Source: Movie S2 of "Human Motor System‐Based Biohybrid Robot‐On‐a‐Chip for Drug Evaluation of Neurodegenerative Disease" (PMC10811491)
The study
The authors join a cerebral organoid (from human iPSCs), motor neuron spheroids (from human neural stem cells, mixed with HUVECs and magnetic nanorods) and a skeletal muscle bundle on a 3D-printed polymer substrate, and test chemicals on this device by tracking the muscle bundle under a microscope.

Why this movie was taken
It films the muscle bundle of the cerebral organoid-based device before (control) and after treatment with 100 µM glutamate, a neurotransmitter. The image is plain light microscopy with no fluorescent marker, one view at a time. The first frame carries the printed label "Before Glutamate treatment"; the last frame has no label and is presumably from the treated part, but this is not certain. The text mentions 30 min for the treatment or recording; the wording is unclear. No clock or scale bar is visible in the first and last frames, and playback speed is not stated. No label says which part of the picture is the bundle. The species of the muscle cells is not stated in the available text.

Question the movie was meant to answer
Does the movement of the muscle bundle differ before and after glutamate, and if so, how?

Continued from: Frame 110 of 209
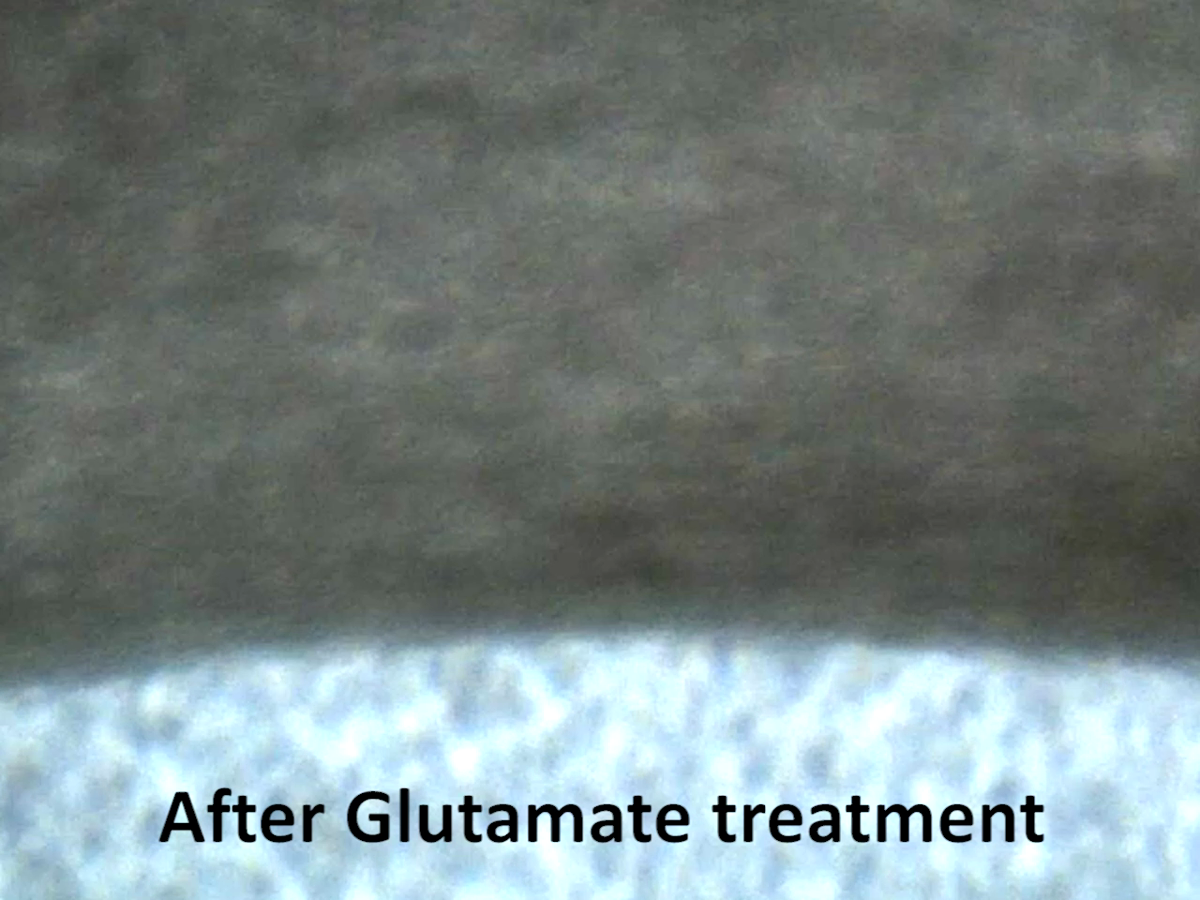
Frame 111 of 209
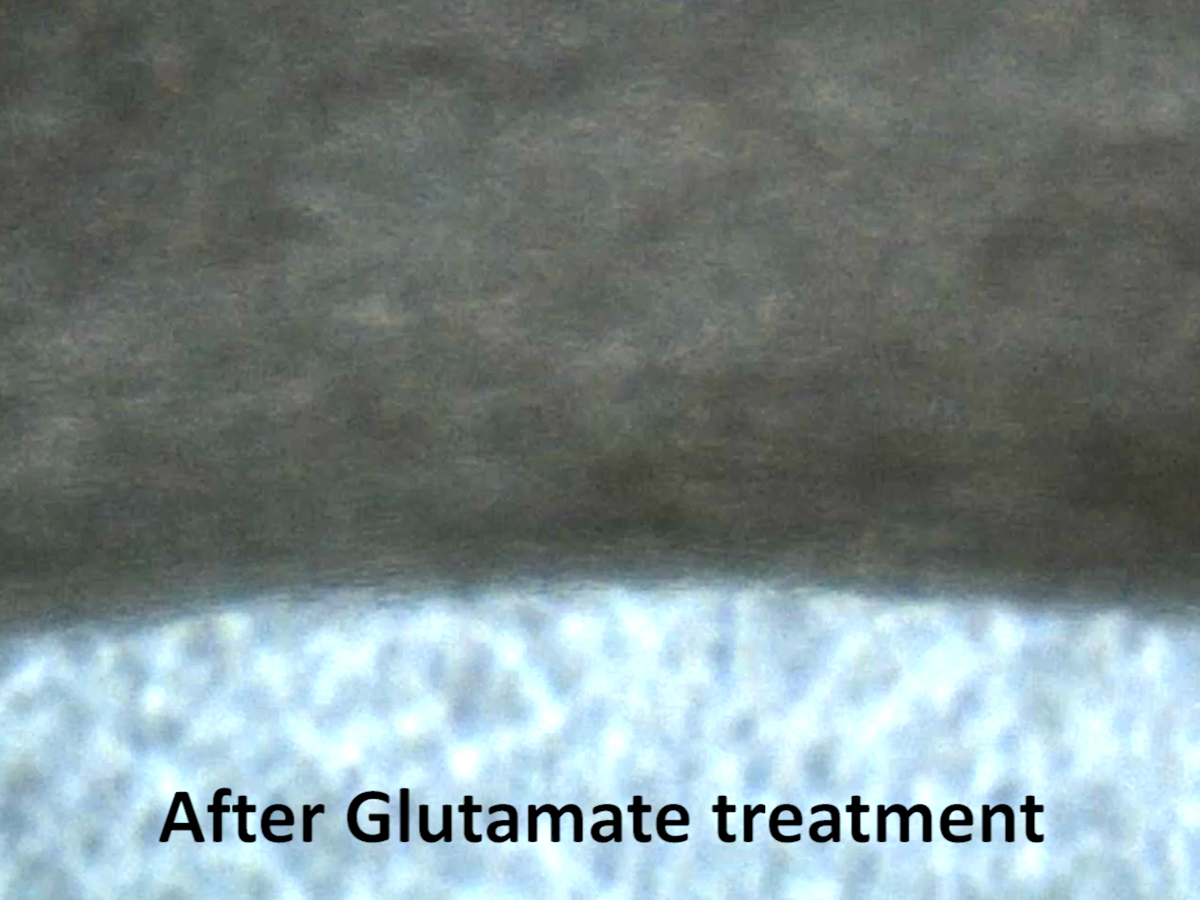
The glutamate-treated bundle makes a fast, large stroke, most likely a synchronous twitch or the recoil from one. Within one frame its border and internal dark patches jump inward together, nearly four times as far as the largest single control stroke, while the background speckles stay put. The tissue itself is therefore moving.

Patches also slide along the fibre axis by nearly equal amounts at both ends of the view, so many myotubes are probably shortening or relaxing together elsewhere and carrying this stretch against its attachments. Sideways travel is not quite uniform: tissue near the border moves somewhat farther than tissue deep inside, as if the deeper part were held more firmly. The border keeps its curve as it moves. Without a return stroke, I can't say whether inward is contraction or relaxation.

A larger movement is what I would expect if glutamate excites the upstream neurons and motor neurons then recruit more myotubes through acetylcholine. One stroke cannot establish that, however: spontaneous firing, a mechanical disturbance or a difference in playback remain possible.

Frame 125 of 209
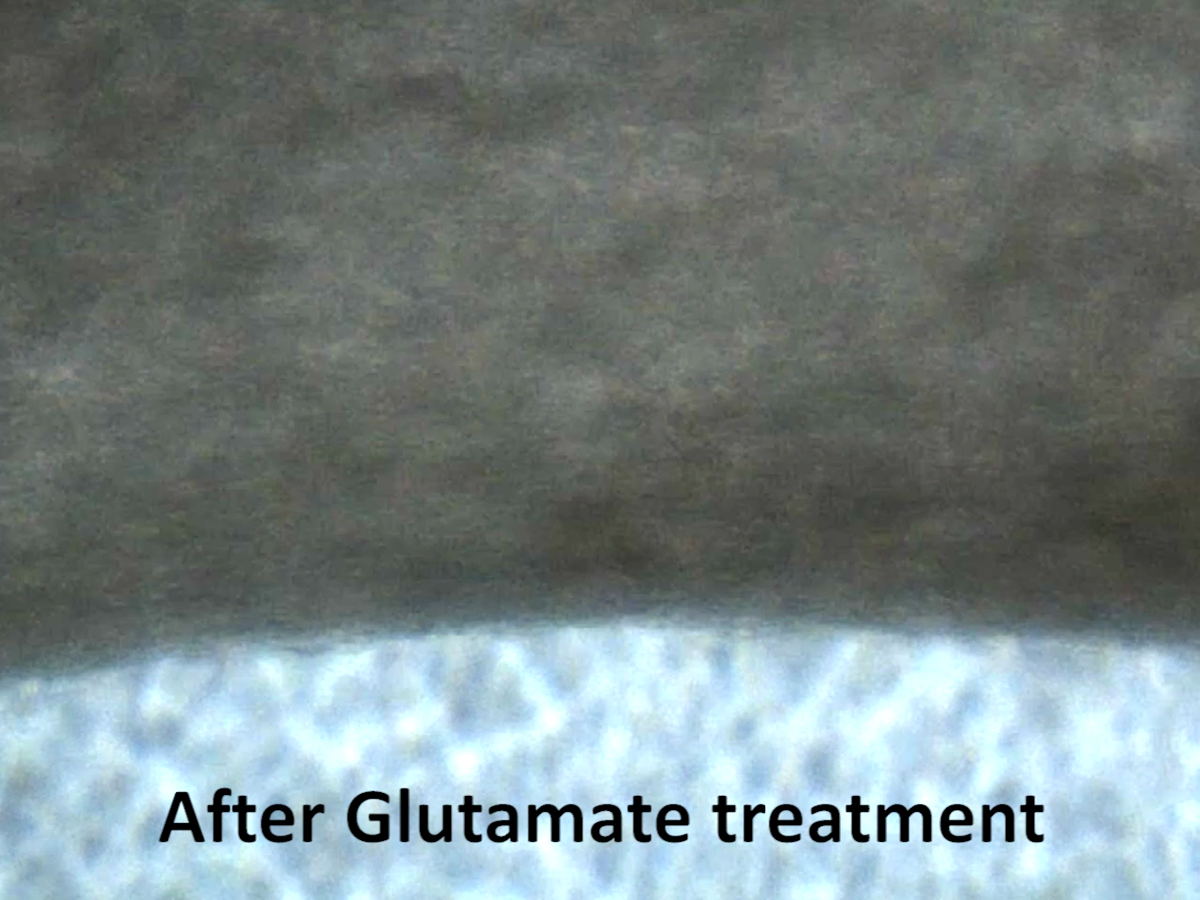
The glutamate-treated bundle keeps making large back-and-forth strokes, so the jump at frame 111 was part of repeated activity, probably myotubes twitching. Its border and internal patches swing outward at 113, 116, 121 and 125, drawing back inward at 115, 119 and 122 between them, and the last outward stroke is the largest of the four. No outward position is held for more than two successive images. The background speckles hold still throughout.

The lengthwise slide does not follow the sideways stroke in a fixed way: in the first outward strokes the patches slide one way along the fibres, and in the last two the opposite way. At 125 the slide is similar across the view, with spacing largely kept, so this stretch is probably being pulled along by shortening elsewhere, then released by elastic recoil. Different groups of myotubes pulling in turn could explain the changing path. Which direction is contraction remains unclear.

The strokes far exceed the control excursions and are irregular in size. Glutamate-excited neurons driving more myotubes through acetylcholine would fit, and nothing yet suggests the muscle has been silenced. Spontaneous firing or mechanical disturbance remains possible, and unknown playback speed prevents a rate comparison.

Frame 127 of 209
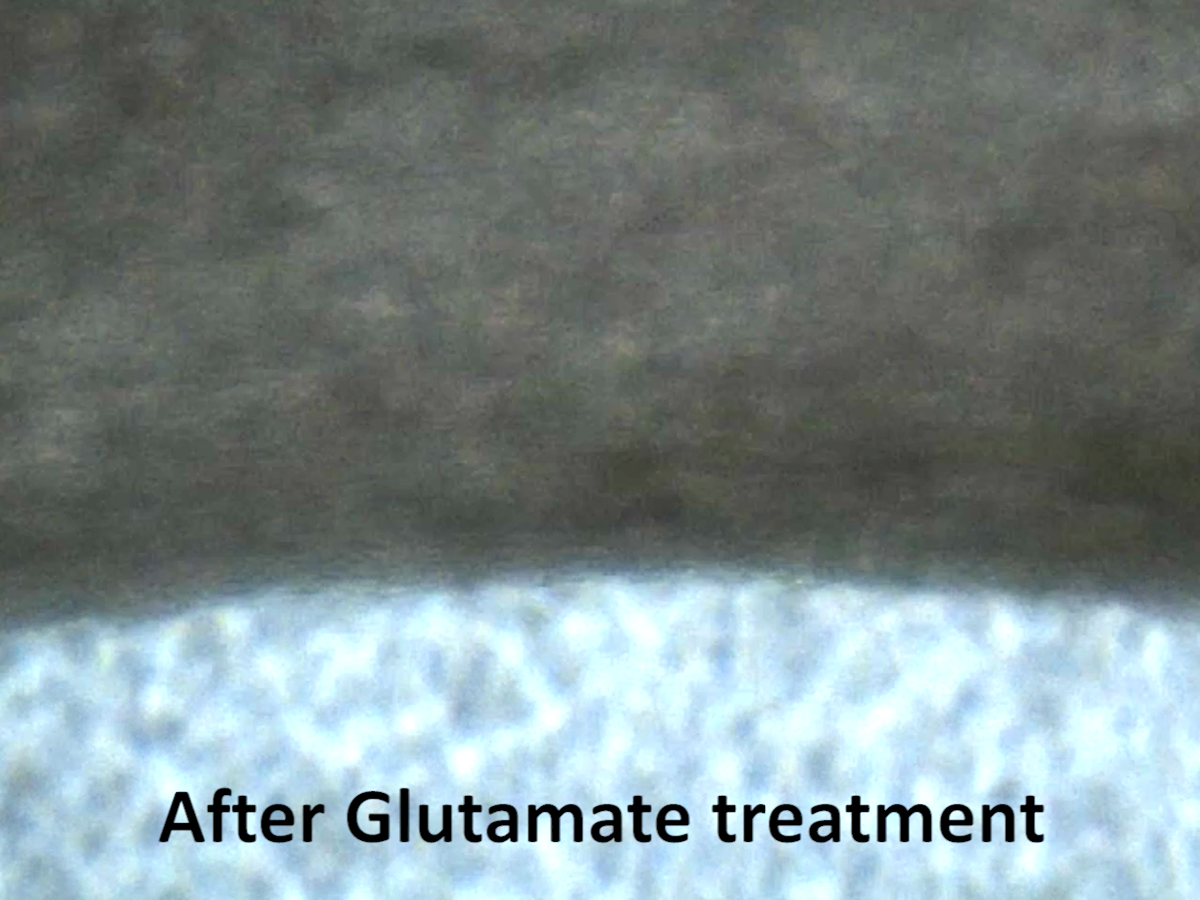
The glutamate-treated bundle quickly reverses its last outward stroke, completing an out-and-back movement that fits a twitch and recoil better than a lasting shift in length. Within two frames, its border and internal dark patches swing well inward while the background speckles stay fixed. Patches that I can follow near the border and deeper inside also slide along the fibre axis by similar amounts, and the border keeps its curve. This stretch is therefore still being carried largely as a unit, probably by myotubes shortening outside the view.

Myotubes would shorten as calcium is released, then lengthen under elastic tension as the sarcoplasmic reticulum takes calcium back up. The outward and inward strokes look similarly fast at this sampling, so speed does not show which is contraction.

The prompt return argues against sustained contracture, and the muscle remains active. Glutamate-driven motor neuron bursts could produce this, but spontaneous firing or mechanical disturbance would look alike.

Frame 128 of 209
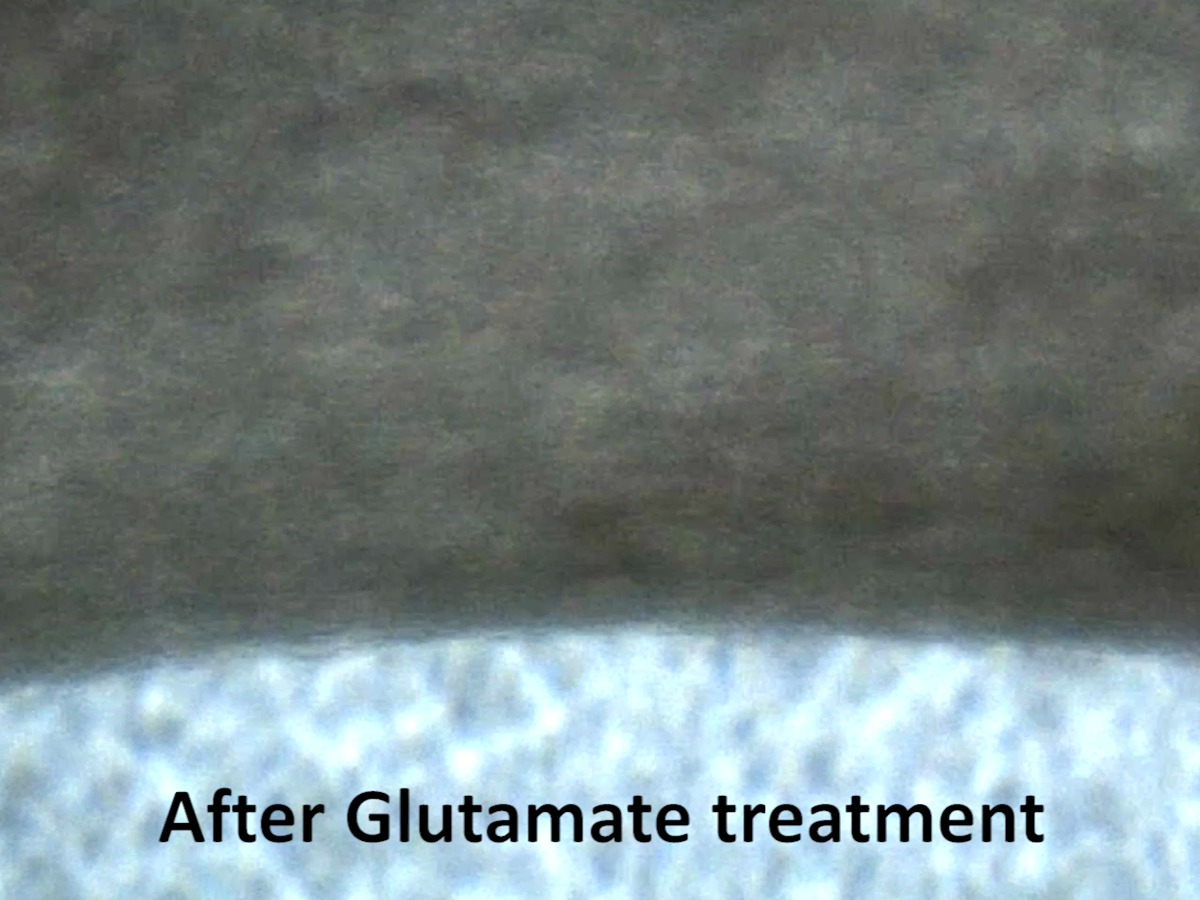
The glutamate-treated bundle reverses again, swinging outward in a single frame with no visible hold at the inward position. This is its largest single stroke so far, about 4% of the view's width, and the quick reversal argues further against contracture or a sustained, fused contraction. It fits brief twitches in which myotubes clear calcium and let elastic tension reset the tissue between bursts. The border advances over the stationary background speckles with its curve unchanged. Patches travel with it, outward and slightly lengthwise, those near the edge about a tenth farther than those deep inside. This stretch is therefore carried, with slight spreading across its width and no measurable shortening along the fibres.

The outward and lengthwise movements come together, as in the outward stroke before frame 127. That suggests a similar oblique pull in both, probably set by the bundle's attachments. Skeletal muscle usually relaxes more slowly than it contracts, yet both directions look abrupt here. Coarse time sampling could hide that asymmetry, or elastic rebound or external vibration could contribute. Glutamate-driven motor neuron firing remains plausible but unproven.

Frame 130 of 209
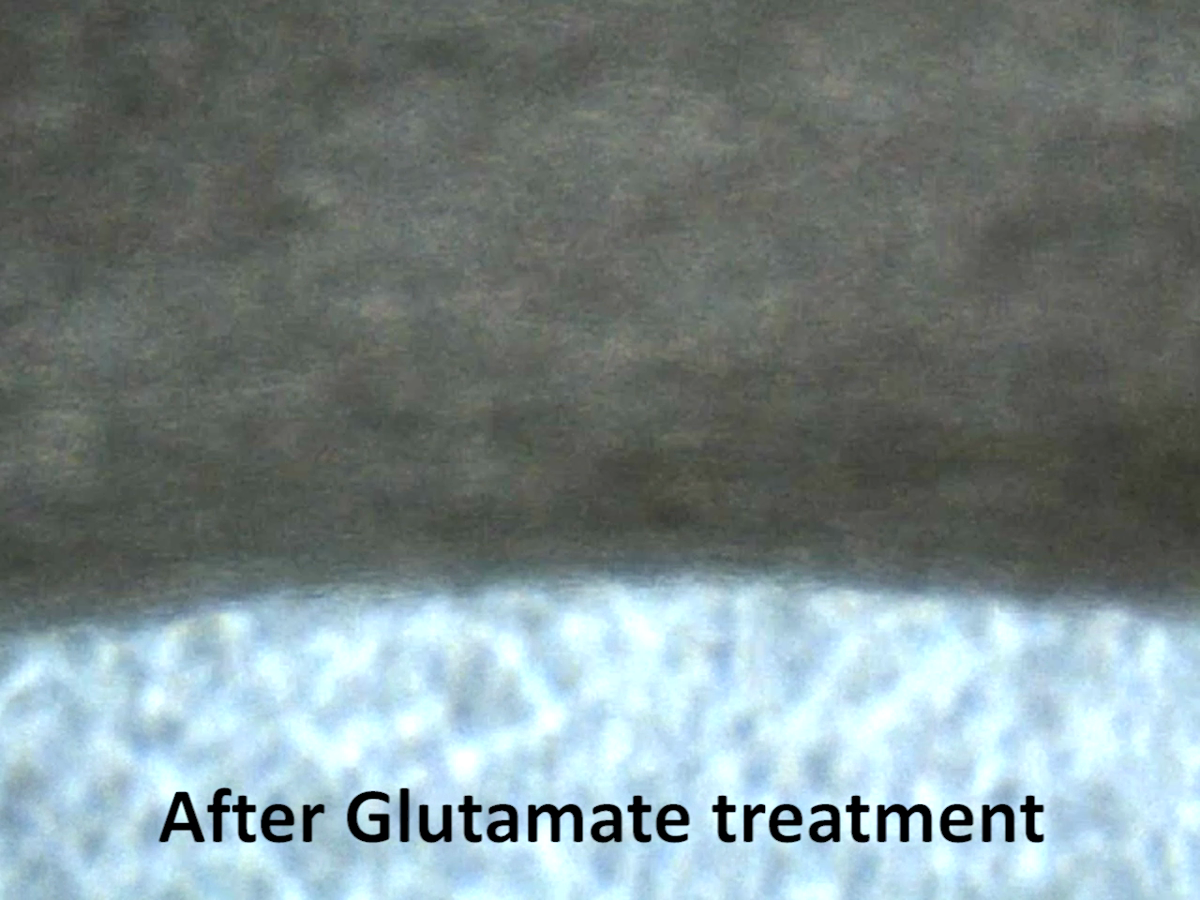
The glutamate-treated bundle swings inward again within two frames, so it is now cycling repeatedly, probably as a short run of twitches. Its border draws well back from the stationary background speckles. Dark patches near the edge and deeper inside move inward and lengthwise by similar amounts, so this stretch is still being carried along an oblique path, without visible local shortening.

The bundle is outward at 125 and 128 and inward at 127 and 130, but every third stored frame only repeats the one before, so these are simply alternating positions in successive new images. The tissue may be cycling as fast as, or faster than, the film can follow, and no rhythm can be read from the spacing. Elastic ringing after a single twitch should die away, yet this swing is still large, which favours renewed force on each cycle. Motor neuron bursts driven by glutamate could supply it through acetylcholine, with myotubes clearing calcium between bursts. Spontaneous myotube firing or continuing external vibration could do the same.

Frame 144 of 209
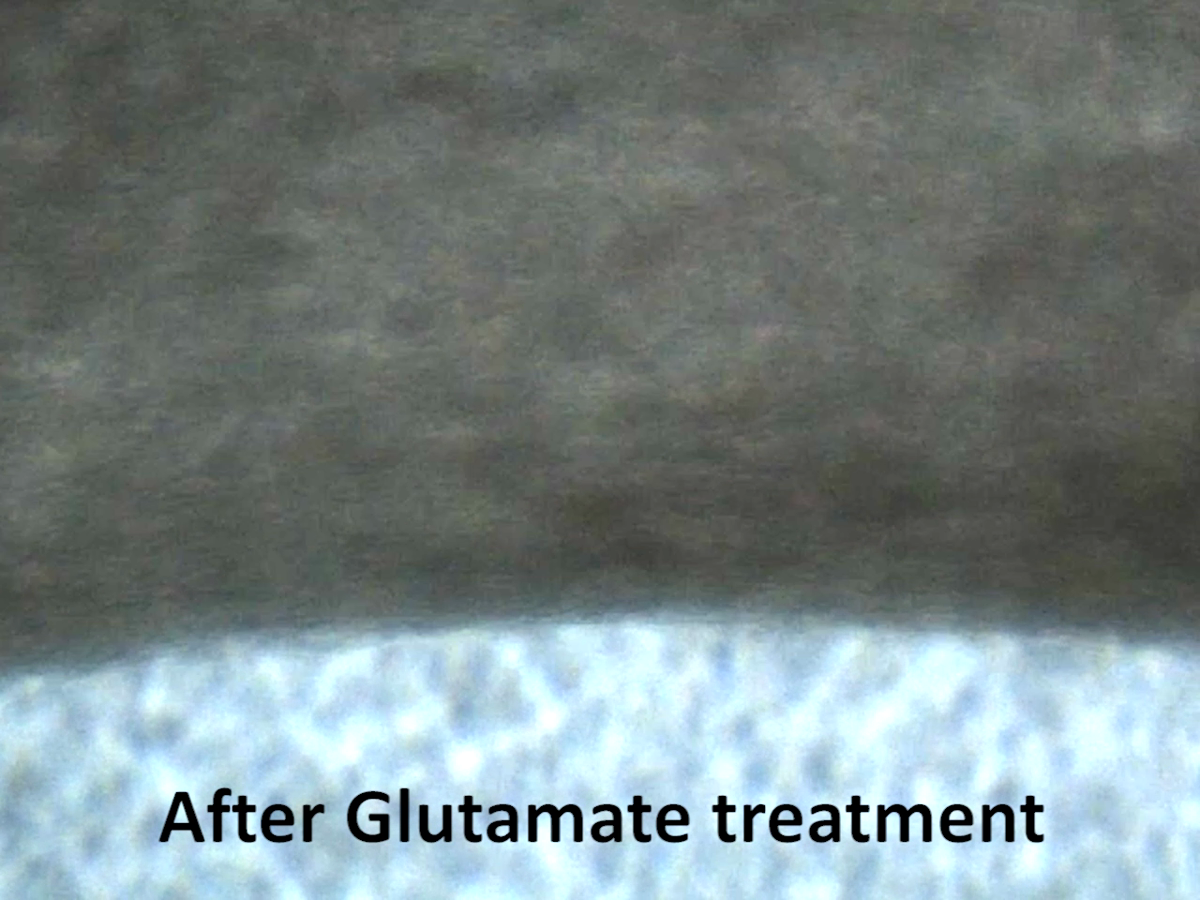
The glutamate-treated bundle keeps cycling without tiring or locking up. After frame 130 its border and internal patches edge outward, return inward at 134, then swing well out at 136, 139 and 144, drawing back fully or partly between, over stationary background speckles. The last of these outward positions is the farthest, which again favours renewed force over dying elastic ringing and argues against contracture or silencing.

Outward travel again comes with a lengthwise slide in the same direction, but the proportion varies: at 144 the patches slide less along the fibres than at 136 or 139, although they move farther sideways. At 139 the tissue texture smears obliquely while the background stays crisp, so the bundle was probably moving fast during that exposure.

Uneven swings and a changing ratio of the two movements could mean that different groups of myotubes fire each time, as irregular motor neuron bursts would cause, but the film could miss peaks between images. Spontaneous myotube firing or vibration would also fit.

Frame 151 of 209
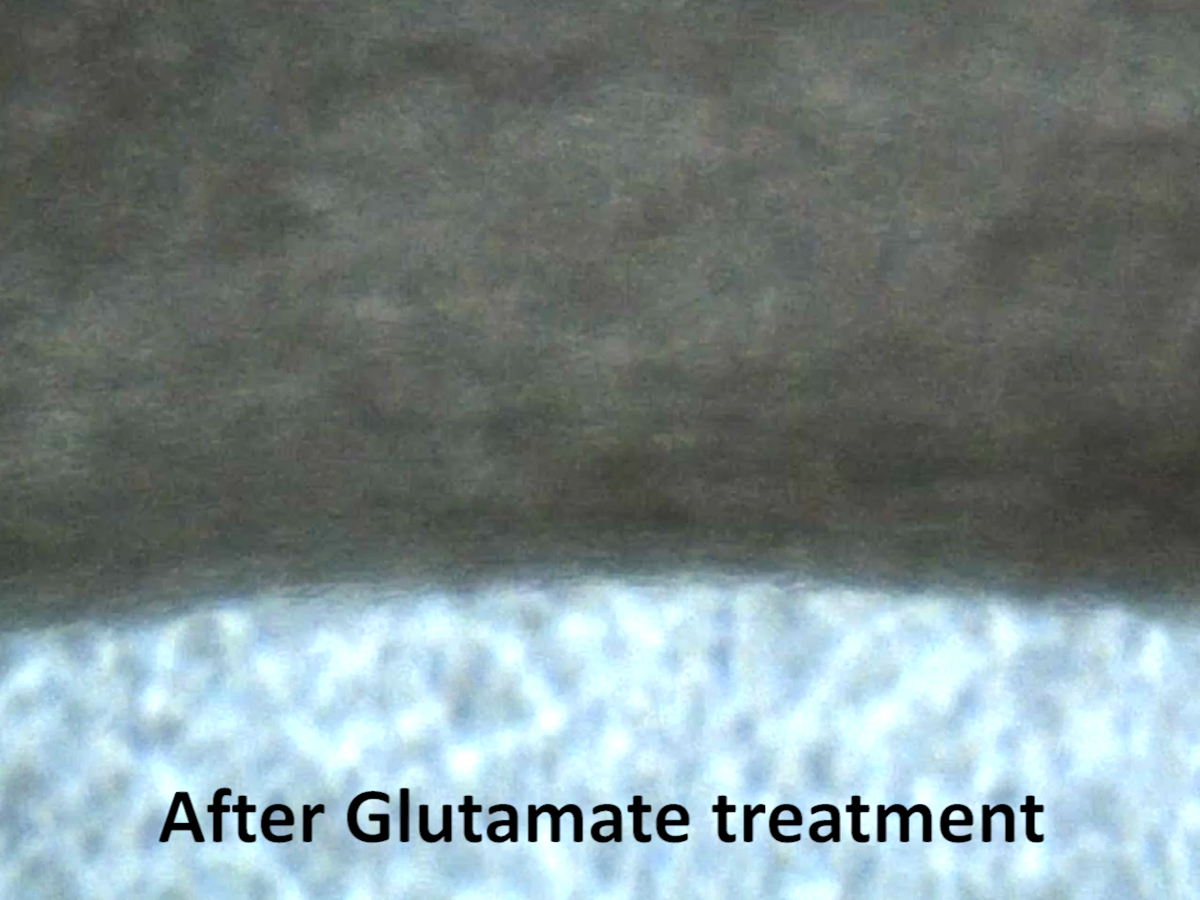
The glutamate-treated bundle is still twitching, probably, and now makes a full out-and-back stroke in two frames. Its border and internal patches snap inward within one frame after 144, stay near that position with a small excursion at 147, then swing out at 150 and return at 151, over fixed background speckles. The inward positions lie close together, and both outward positions are similar, so the tissue resets between strokes without the progressive shortening of contracture.

Frame 147 does not show a resting pause: the tissue is smeared obliquely against a crisp background, so it was probably moving during exposure, and a stroke could have been missed. The brief excursion at 150, set between inward positions that last longer, could mean that outward is the contraction and inward is rest.

Similar end positions would fit similar numbers of myotubes firing each time, as repeated motor neuron bursts could cause. Spontaneous firing or external vibration would also produce them.

